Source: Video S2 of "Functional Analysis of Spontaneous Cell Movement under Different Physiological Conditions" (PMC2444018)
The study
The authors track single Dictyostelium discoideum cells moving with no external guiding cue, at several times from the vegetative state to 5.5 h of starvation, and analyse their motion statistically.

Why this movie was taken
It shows typical conditions for wild-type (AX2) cells starved for 5.5 h; a companion movie shows vegetative cells. Cells were starved in buffer, given 100 nM cAMP pulses every 6 min after the first hour, washed, and placed on a glass coverslip at low density (about 80 cells per mm²) to limit cell-cell interaction. Single panel, phase contrast, no fluorescent marker, 21°C. The cyan lines are not explained in the caption; they appear to be tracked paths of cell centres, and are drawn in full from the first frame. The paper states images every 1 s for 40 min; many of the file's frames are duplicates. The printed clock starts at 00:00 but is not visible in the last frame. Scale bar 100 µm.

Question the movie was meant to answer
How do individual starved cells move when there is no guiding signal?

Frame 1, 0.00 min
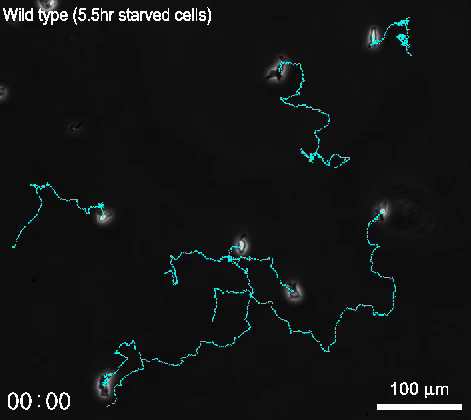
These are Dictyostelium amoebae caught between a solitary feeding life and aggregation. Starvation and pulsed cAMP are known to induce the cAMP receptor and its signalling partners, and to make cells more polarised. Such a cell crawls by polymerising branched actin into pseudopods at its front, gripping the glass, and contracting its rear with myosin II. In nature a cAMP gradient would bias where pseudopods form; here the cells were washed and plated sparsely, so direction must come mainly from the cell's own fluctuating Ras, PI3K and actin activity, although traces of secreted cAMP cannot be excluded. The experiment asks how far a cell's internal polarity holds a course, and when it lets go.

At the start, seven tracked cells lie well apart, with no streams or clumps. Their shapes differ: one near the top right is slender, one beside it has several projections, and others are compact, so polarity is probably at different stages from cell to cell. Each cell sits at one end of a line that appears to be its coming path. If so, these paths predict wiggly runs broken by sharp turns and tight tangles where cells linger, heading in different directions with no obvious shared goal.

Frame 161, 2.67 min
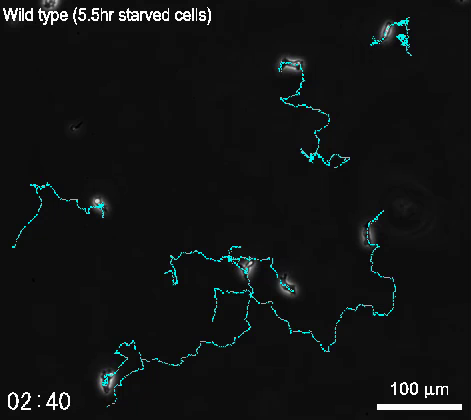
The cells are switching, each on its own schedule, between crawling runs and near-standstills in which they reorganise. The right-hand cell branches before it commits: it is elongated, forks into several arms at about 1.5 to 1.8 minutes, and then lets one front win, stretching into a slender, curved body about 35 µm from its start. The central cell advances, contracts into a compact, bright body (bright because a thicker cell refracts more light), then spreads and leaves by a sharply different direction. Its front probably collapsed and a new one won the competition elsewhere. The top-right cell rounds up for about a minute too, then elongates and sets off, while its many-armed neighbour reduces to a single long axis and shifts about 15 µm.

The bottom-left cell keeps changing its outline yet barely shifts, so protrusion without one dominant front gives little travel. The cells now follow their drawn lines, confirming these as coming paths; tangles mark pauses, and the unmatched timing argues against a shared cue.

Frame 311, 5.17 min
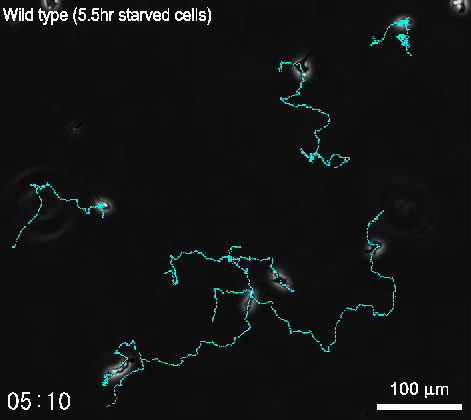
The cells are trading roles: one that was stuck becomes polarised, while one that was running stalls, so polarity seems to be a temporary state rather than a fixed trait of each cell. The bottom-left cell remodels in place for over a minute, then stretches into one long axis toward its upcoming path; probably one pseudopod has outcompeted the rest, with myosin II restraining the flanks. The right-hand cell loses its slender form, shortens and slows where its path kinks.

The central cell shows how a turn can be settled by trial. It extends sideways toward the slender cell, abandons that protrusion, elongates along a different axis, rounds up briefly and extends again, covering about 40 µm in bursts. It passes within about 40 µm of the slender cell and moves on without pairing, so any local signal did not hold it, although a brief bias of that arm cannot be excluded. The upper-middle cell draws its body together, then sends a thin projection away from its upcoming path, so extending an arm does not by itself commit a cell to that direction. The left cell keeps reshaping with little travel, and the top-right cell reaches its dense tangle. The staggered timing again favours internal control.

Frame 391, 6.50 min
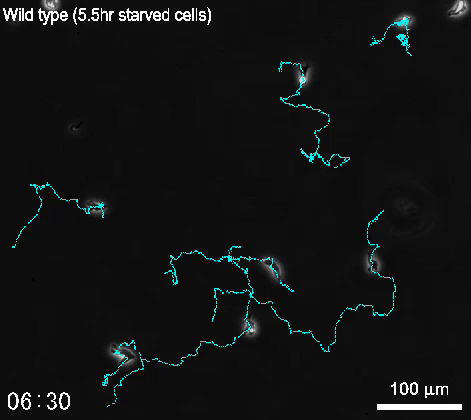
The cells are turning in two ways here: by steering a front they keep, or by dismantling it and starting again. The bottom-left cell steers. Its dark, presumably thin leading lobe curls, then swings to the opposite side, and by the end the body is bent into a hook behind it without rounding up. In other Dictyostelium work, new pseudopods often split from existing ones (PMC2668753), which probably explains how polarity survives this turn. The slender cell to the right of the central one starts compact and lobed, sends one lobe forward and lengthens behind it into a smooth curved spindle, advancing about 15 µm.

The central cell resets. It runs about 30 µm, shortens, forks, withdraws the side arm and ends compact and bright where its path bends, probably as contraction outweighs protrusion.

The left cell, compact at first, extends arms on both sides and then stretches along its upcoming path. The right-hand cell moves on past its kink. The upper-middle cell has withdrawn its thin projection after little net travel, and the top-right cell stays in its tangle.

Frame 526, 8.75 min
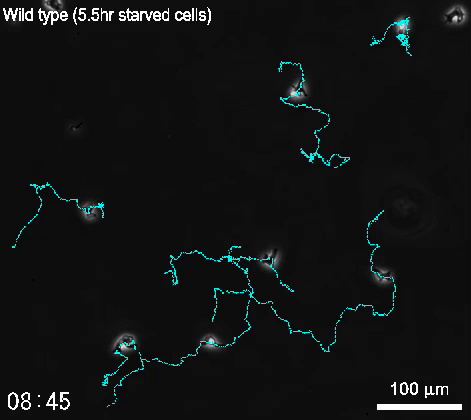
A cell can evidently contract without forgetting its course. The central cell covers about 50 µm in inchworm-like cycles, stretching, shortening, stretching again and ending compact and bright, yet it holds much the same curved route throughout. At over 20 µm/min it travels more than twice as fast as any other tracked cell here; starved cells elsewhere average about 10 µm/min (PMC2668753). I earlier read its compact phases as resets; these suggest that rounding up need not erase polarity. In other work, cGMP-regulated myosin II at the rear stores a cell's polarity axis for about two minutes (PMC7877599), so such a rear memory probably outlasts each contraction.

The bottom-left cell loses the front it had been steering. A long, thin arm extends away from its body, is withdrawn within about half a minute, and after a compact phase another reaches out on nearly the opposite side. The body then shifts toward this second arm, so the later protrusion wins. The slender cell near the central one also gives up its single axis, forking into a V at the bend in its path.

The right-hand and upper-middle cells each advance nearly 20 µm, while the left cell rounds up with little travel.

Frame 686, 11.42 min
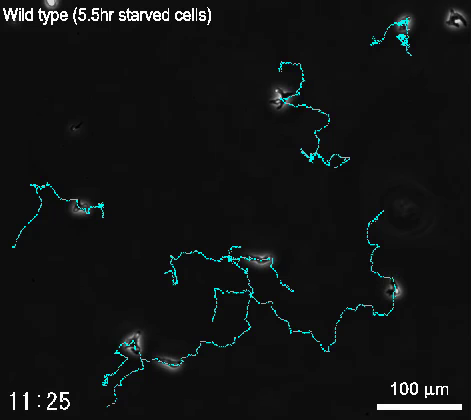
Several cells are settling competitions between fronts, and travel picks up once one wins. The central cell forks, and one arm reaches away from its coming path. It withdraws that arm, tightens into a compact, bright body, then stretches into a single slender axis. It covers about 20 µm in the first half of the interval and 35 µm in the second. Its course again survives contraction, supporting a persistent internal asymmetry. The forked cell to its right hardly moves for two minutes, then collapses its V into one axis. Probably the stronger pseudopod takes the shared actin regulators while myosin II helps retract the loser.

The upper-middle cell does the reverse: it leads with a dark, thin front, draws in its bright rear, then breaks into several projections at the sharp bend in its path. The left cell also extends and withdraws a side arm before shifting along its path.

The bottom-left cell, rounded at first, reaches away and becomes triangular. The central cell is now only about 50 µm from it, so local signalling between these two becomes harder to exclude.

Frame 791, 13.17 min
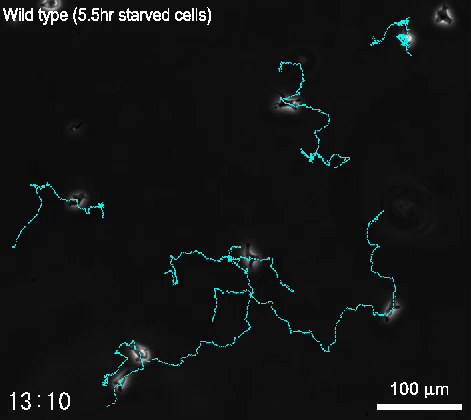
Two cells now meet, so movement here can no longer be treated as wholly independent. The central cell advances while contracting into a bright ball, and the bottom-left cell sends a dark, thin arm toward it. The two press against each other, but the central cell keeps its own outline: it slides past its neighbour, stretching along its outgoing path with a thin trailing rear. The bottom-left cell then swings an arm round until its tip meets that rear, an apparent head-to-tail touch, and within about five to ten seconds the two have parted. The arm could reflect a trace of cAMP from the neighbour or a chance protrusion. Starved cells are known to form head-to-tail streams, yet these two are already about 40 µm apart, so the encounter produced no lasting pair.

Elsewhere polarity still turns over. The slender cell holds its axis, then becomes cross-shaped as rival fronts emerge. The upper-middle cell stretches briefly into a bent body, then sprouts several arms again as it leaves its sharp bend. The right-hand cell elongates from a compact state and advances about 25 µm. The top-right cell shifts about 15 µm down its tangle and draws up into a bright, compact body.

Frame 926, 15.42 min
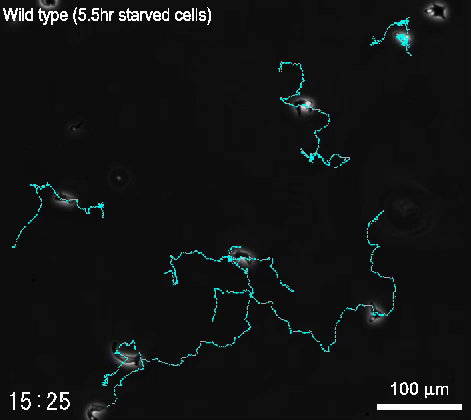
The encounter has not turned into following: the two cells part, and each rebuilds a front on its own timetable. The central cell, departing, first contracts into a bright ball, then elongates along its route, bends and reaches the field edge, covering about 50 µm. The bottom-left cell, left behind, does try its direction: for nearly a minute it extends a lobe toward the departing cell, lengthening its body that way, then curls the lobe back and withdraws it. It reshapes in place for another minute before stretching into one curved body whose dark, probably thin front points away from the departing cell. A trace of cAMP may have biased that first lobe, but any attraction was too weak or brief to recruit this cell, and lingering effects of contact or chance would serve as well.

Single fronts also win elsewhere. The left cell works through several arms with little travel, then becomes slender along its path, moving mostly in the last minute. The slender cell turns its cross into an arch, then a body nearly at right angles to its earlier long axis, probably as a side pseudopod took over. The right-hand cell does the opposite: it rounds up, advances nearly 20 µm and ends with several projections.

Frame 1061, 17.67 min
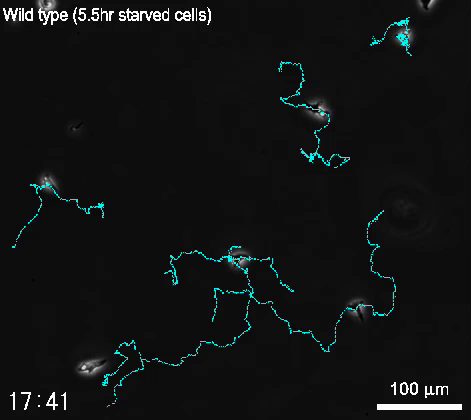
The bottom-left cell, left behind after the encounter, turns a protrusion into travel, making a full stretch-and-catch-up step. It draws in its curved front and becomes compact, then sends a long, dark, probably thin arm outward. The arm begins hooked and straightens; within about half a minute the body has shortened around its far end, leaving a tapered rear. Actin probably drives the extension, while myosin II contraction and rear detachment bring the body up. It covers about 40 µm without following the central cell, which has left the field, again arguing against lasting recruitment. This run has no drawn line, so the lines do not show every cell's whole path; this cell's line stops near the place where the two met, perhaps because the trackers dropped it at contact.

The left cell elongates, advances nearly 30 µm and bunches up at a sharp corner. The right-hand cell advances about 20 µm despite growing a side arm, and the upper-middle cell travels again after compacting and elongating. The slender cell only remodels in its tangle, so shape change without one winning front still yields little travel.

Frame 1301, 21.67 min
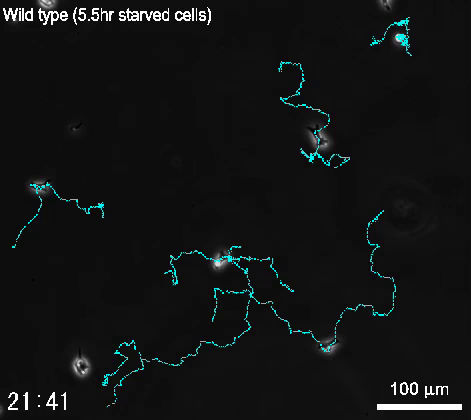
Protrusion turns into travel most clearly where a single front dominates. The right-hand cell moves little while its side arm persists. It then withdraws the arm, becomes compact, stretches into a slender body and covers about 50 µm in two and a half minutes, before shortening at a sharp corner. Probably myosin II cleared the rival arm, leaving actin assembly to one end.

The upper-middle cell forks yet rounds its bend and advances nearly 50 µm along its path, passing through curved and many-armed shapes, so brief rivals need not stop a run. The cell left behind after contact loses its last run: it forks, rounds up, and repolarises on a near-perpendicular axis, but ends compact with one thin projection and little net travel.

The slender cell creeps about 25 µm out of its tangle between compact phases, and the left cell barely shifts. The top-right cell, short and nearly stationary since about 13 minutes, now rounds into a bright ball for over two minutes, perhaps a long contraction with weakened adhesion; preparation for division cannot be excluded.

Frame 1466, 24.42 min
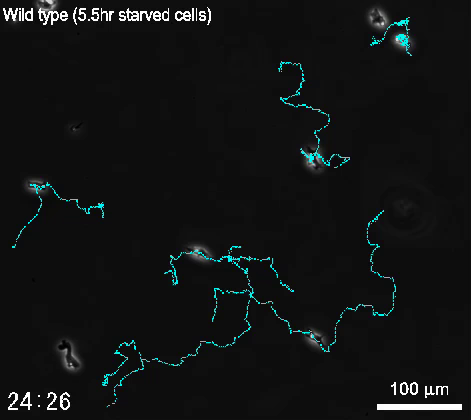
A long body does not guarantee travel: a cell also needs one end to win. The left cell stays mostly slender yet barely shifts, probably because its two ends remain too evenly matched or its rear holds on. That qualifies my earlier link between a single axis and travel.

The cell left behind after contact runs through rival fronts fastest. It carries its thin projection into a three-armed shape, drops it for a perpendicular axis within half a minute, curls up, then sends a new dark arm out on roughly the abandoned side. The body begins following, for about 20 µm net, so a losing direction can win later.

The right-hand cell overshoots its corner, withdraws that protrusion, compacts, and leaves on a new axis. The slender cell stretches out of its compact state and covers about 25 µm. The upper-middle cell travels similarly far before slowing in its tangle with several projections.

The top-right cell stays compact with no division visible. An untracked cell comes in from the field edge to about 40 µm away; it is probably the one that had crawled round the other side of it at roughly 45 to 65 µm for the preceding ten minutes. Local signalling is therefore possible there, though they have not closed the gap.

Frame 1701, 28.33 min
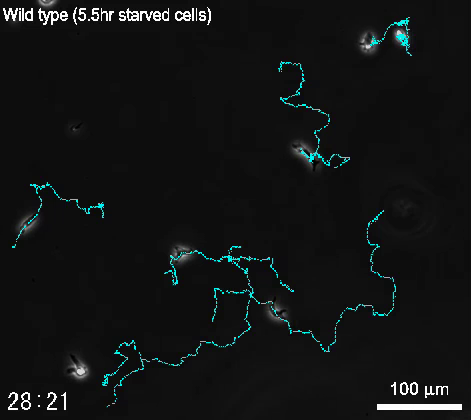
Release from a stall here comes with a new axis or the loss of a rival arm. The left cell, whose slender body was going nowhere, bends round its corner and then runs about 45 µm as a single spindle. One end has evidently won, probably because the old rear finally let go. The right-hand cell covers about 55 µm, stretching, branching briefly at a bend, stretching again and ending with several projections; the branching does not stop it. The slender cell stays almost in place while a side arm persists for over a minute, then withdraws it and advances about 20 µm.

The cell left behind after contact abandons the arm I thought its body was following. It curls up for about two minutes, sends an arm the opposite way and gathers into a bright ball there, with two dark projections.

The upper-middle cell restretches with little travel. The top-right cell stays short, shifting several micrometres and back. Its neighbour passes along its flank at a steady 40 to 48 µm, neither closing nor leaving, which fits neither strong attraction nor clear independence.

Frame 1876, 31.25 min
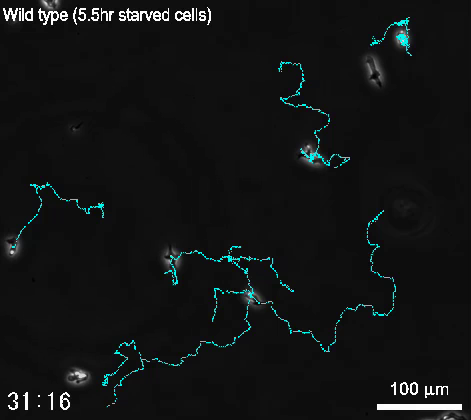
Running and stalling keep changing hands. The left cell finishes its straight run, advancing about 30 µm in roughly 90 seconds, then shortens and brightens at the end of its drawn path. By the end a dark, probably thin lobe lies on its former rear side, so its front-back axis may be loosening. The right-hand cell again combines contraction with progress: it rounds up, spreads several projections, restretches and covers about 30 µm.

The slender cell turns its corner, breaks into several projections, then holds an arm away from its coming path for over a minute with little travel. The upper-middle cell likewise extends and withdraws a side arm almost in place.

The cell left behind after contact draws in its dark arms and shows two bright lobes, suggesting division, but no separate daughters appear; local contraction is a simpler explanation.

The top-right cell's neighbour, compact at first, elongates and moves about 35 µm, but mostly past that cell rather than away from it: their gap grows only from about 42 to 50 µm while the top-right cell stays short. Its course still gives no sign of being either drawn in or driven off.

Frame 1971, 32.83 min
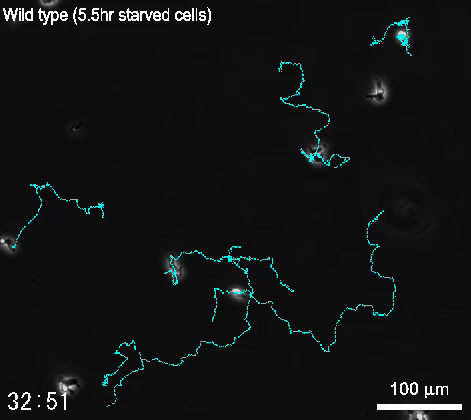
Two cells abandon arms that pointed the wrong way and commit to new axes, showing again that a front can be outcompeted rather than simply steered. The slender cell withdraws its off-path arm within about a minute, gathers briefly, then stretches along its coming path and shifts about 15 µm. The right-hand cell stays multi-armed at its corner and tries a roughly perpendicular axis. It contracts into a bright, two-lobed body, then elongates along the path at a sharp angle to its approach. Its roughly 20 µm of travel comes mostly in the second half, probably once myosin II contraction has cleared the rival arms.

The left cell carries on beyond its drawn line, bending toward the field edge, so leaving the field probably ended its track. The cell left behind after contact remains single, making division less likely: it elongates, then re-forms arms after about 15 µm. The top-right cell stays compact while its neighbour moves about 25 µm farther away, shortens and becomes three-armed. The upper-middle cell keeps remodelling nearly in place.

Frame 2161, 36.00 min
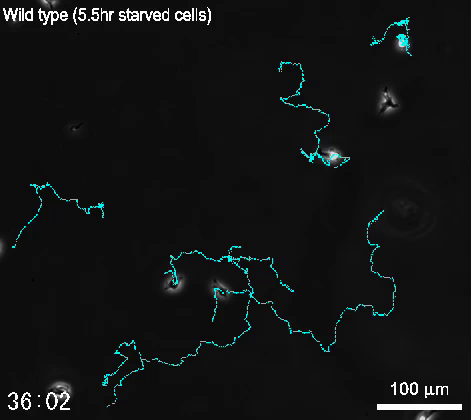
Both a broad trial period and a clean stretch can carry a cell about 20 µm here, so modest travel does not require one lasting axis. The upper-middle cell remodels in place for about 90 seconds, stretches diagonally out of its tangle, then contracts into a bright body farther along its path. A dark projection still points backward, perhaps a retracting rear or a new rival front.

The right-hand cell flattens from a bright spindle into several arms, yet reaches its next corner. The slender cell advances nearly as far, first elongated and then multi-armed.

The cell left behind after contact shows that stretching alone is insufficient: it spans roughly 40 µm, then gathers up again with little net travel. Probably neither end gained lasting grip. The untracked cell swaps three arms for one axis and back again, shifting about 15 µm.

The top-right cell stays compact, shifting only slightly, without visible division. The left cell has almost left the field, supporting the earlier explanation for its ended track.

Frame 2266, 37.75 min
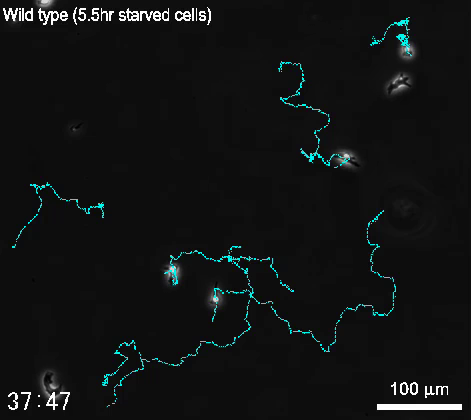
Long-held shapes are giving way to new fronts, and two cells that were drifting apart now converge. The top-right cell ends its long stall, moving about 10 µm toward its untracked neighbour. The neighbour drops its three arms, bends into a curve and swings its axis, advancing about 25 µm toward it. Their gap falls from about 70 to 40 µm, so attraction becomes more plausible: traces of cAMP could bias both cells, though chance could also bring them together.

The upper-middle cell keeps its backward projection for most of a minute, then extends a thin front ahead as the old one disappears, advancing over 15 µm. The right-hand cell turns its corner by aligning a new axis, then contracts into a bright body trailing a thin tail, probably a rear still detaching. The slender cell instead reverses, backtracking over 10 µm along its own route. These last two come within about 45 µm of each other around 36.5 minutes and then separate, so nearness alone does not make cells converge.

The cell left behind after contact extends a long arm, and this time its body begins to follow. The left cell has gone from the field.

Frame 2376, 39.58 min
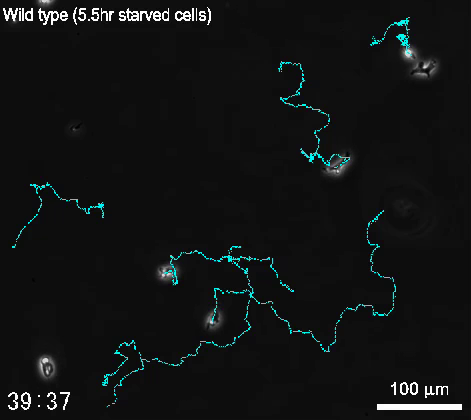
Polarity keeps turning over to the end of the tracks, and the convergence near the top right now looks one-sided. The untracked neighbour does nearly all the travelling, about 35 µm. It compacts, throws out several projections, then stretches into a long, curved body that slides past the top-right cell rather than aiming straight at it. Only at the end does one of its arms point toward that cell, which meanwhile rounds up, barely shifts and extends a small projection. They end about 25 µm apart, centre to centre, so a cAMP trace could be biasing their protrusions, but the sideways course fits self-directed motion as well.

The upper-middle cell drops its outward projections, lays a new axis and backtracks nearly 15 µm, despite arms at both ends. The right-hand cell stretches, then gathers about 25 µm farther on in its established direction, probably by pseudopod extension followed by myosin II contraction. The cell left behind after contact advances nearly 20 µm, then rounds up. The slender cell stays many-armed and hardly moves.

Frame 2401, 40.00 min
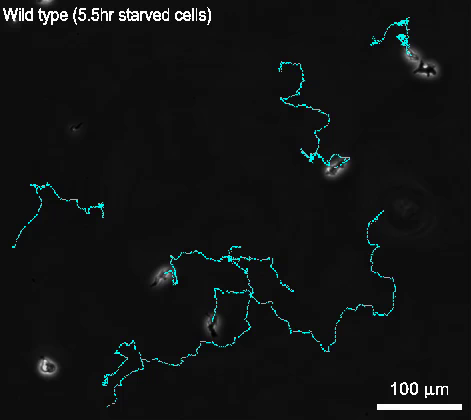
In these last 25 seconds, two cells build new fronts faster than their bodies can follow, the first half of a crawling step. The slender cell leaves its many-armed stall: its short projections give way to one axis and a dark, probably thin front pushes out about 10 to 15 µm, while the body shifts only a few micrometres. The right-hand cell extends a similar dark lobe in its established direction, so its course again outlasts a contraction.

The top-right cell changes from a bright ball into an elongated body reaching toward its untracked neighbour, until their facing edges nearly touch. This corrects my view of the convergence as one-sided. Short-range cAMP could be guiding the arm, but one protrusion cannot rule out chance, and overlapping halos hide whether the cells touch.

The cell left behind after contact stays compact and the upper-middle cell barely shifts. To the end, cells polarise on separate schedules, mostly consistent with internally generated direction, with local signalling unresolved where neighbours come close.

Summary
Starvation and cAMP pulses are known to prime Dictyostelium amoebae to polarise and aggregate. Without a supplied gradient, these cells crawl by making pseudopods, letting one win, and bringing the rear forward, probably through actin assembly and myosin II contraction. From 0 to 13 min, sparse cells ran, paused, forked and turned on separate schedules. The central cell was much the fastest, averaging about 22 µm/min in stretch-and-shorten cycles against 7 to 12 for the others. It met the bottom-left cell at about 12.5 min, slid past it and reached the field edge by 15.4 min, about 260 µm from its start. From 15 to 33 min, cells swapped roles: the left cell stalled, then ran out of its track, while the top-right cell stayed short and nearly stationary from about 13 to 36 min. The right-hand cell travelled farthest of the cells that stayed in view, ending about 240 µm from its start. From 36 to 40 min, the top-right cell and an untracked neighbour drew close, while the others kept repolarising independently. No streams formed.

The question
The movie answers this partly. Without an applied signal, starved cells move in self-polarised runs lasting minutes, broken by stalls, competing fronts and turns. They either steer a kept front (6.50 min) or abandon one for another (11.42, 32.83 min). A single axis often helps travel but is insufficient (24.42 min). Differing directions and unmatched timing, visible across the 0.00, 8.75, 21.67 and 32.83 min frames, favour internal control. In the companion vegetative movie, ten cells followed in a similar way averaged only about 4 µm/min and ended 4 to 73 µm from their starts, so starvation goes with faster, farther travel. However, seven tracked cells, some leaving early, cannot establish the statistics. Molecular activity is not shown, and secreted cAMP cannot be excluded when cells come close (about 4.5, 12.5, 36.5 and 40 min).

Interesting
First, direction can survive contraction: the central cell held its curved course through compact phases (6.50–13.17 min). Some front-back asymmetry may persist when the shape is lost. In other work, cGMP-regulated myosin II at the rear holds the polarity axis for about two minutes (PMC7877599), whereas starved cells lacking two PI3Ks make pseudopods much as wild type does (PMC2668753). I am moderately sure of the pattern, less of the cause. Imaging Ras and myosin II reporters through these phases in wild-type and gbpC-null cells would test it.

Second, the top-right cell ended only about 50 µm from its start, after a stall of more than 20 minutes, while the right-hand cell moved about five times farther. The stall is clear; weak adhesion, incomplete development or the cell cycle could explain it. Interference reflection imaging with developmental and cell-cycle reporters could separate these.

Third, close neighbours behaved differently. The bottom-left cell touched the passing central cell's rear and reached briefly after it, but did not follow (12.8–14 min). What is probably one untracked cell stayed within about 80 µm of the top-right cell for most of the movie, skirting it before the two extended toward each other (37–40 min). Two other pairs passed within about 45 µm and parted. Weak cAMP signalling is possible, but my confidence is low with so few encounters. Compare many encounters with chance, using cells lacking adenylyl cyclase A, a cAMP reporter or buffer flow.

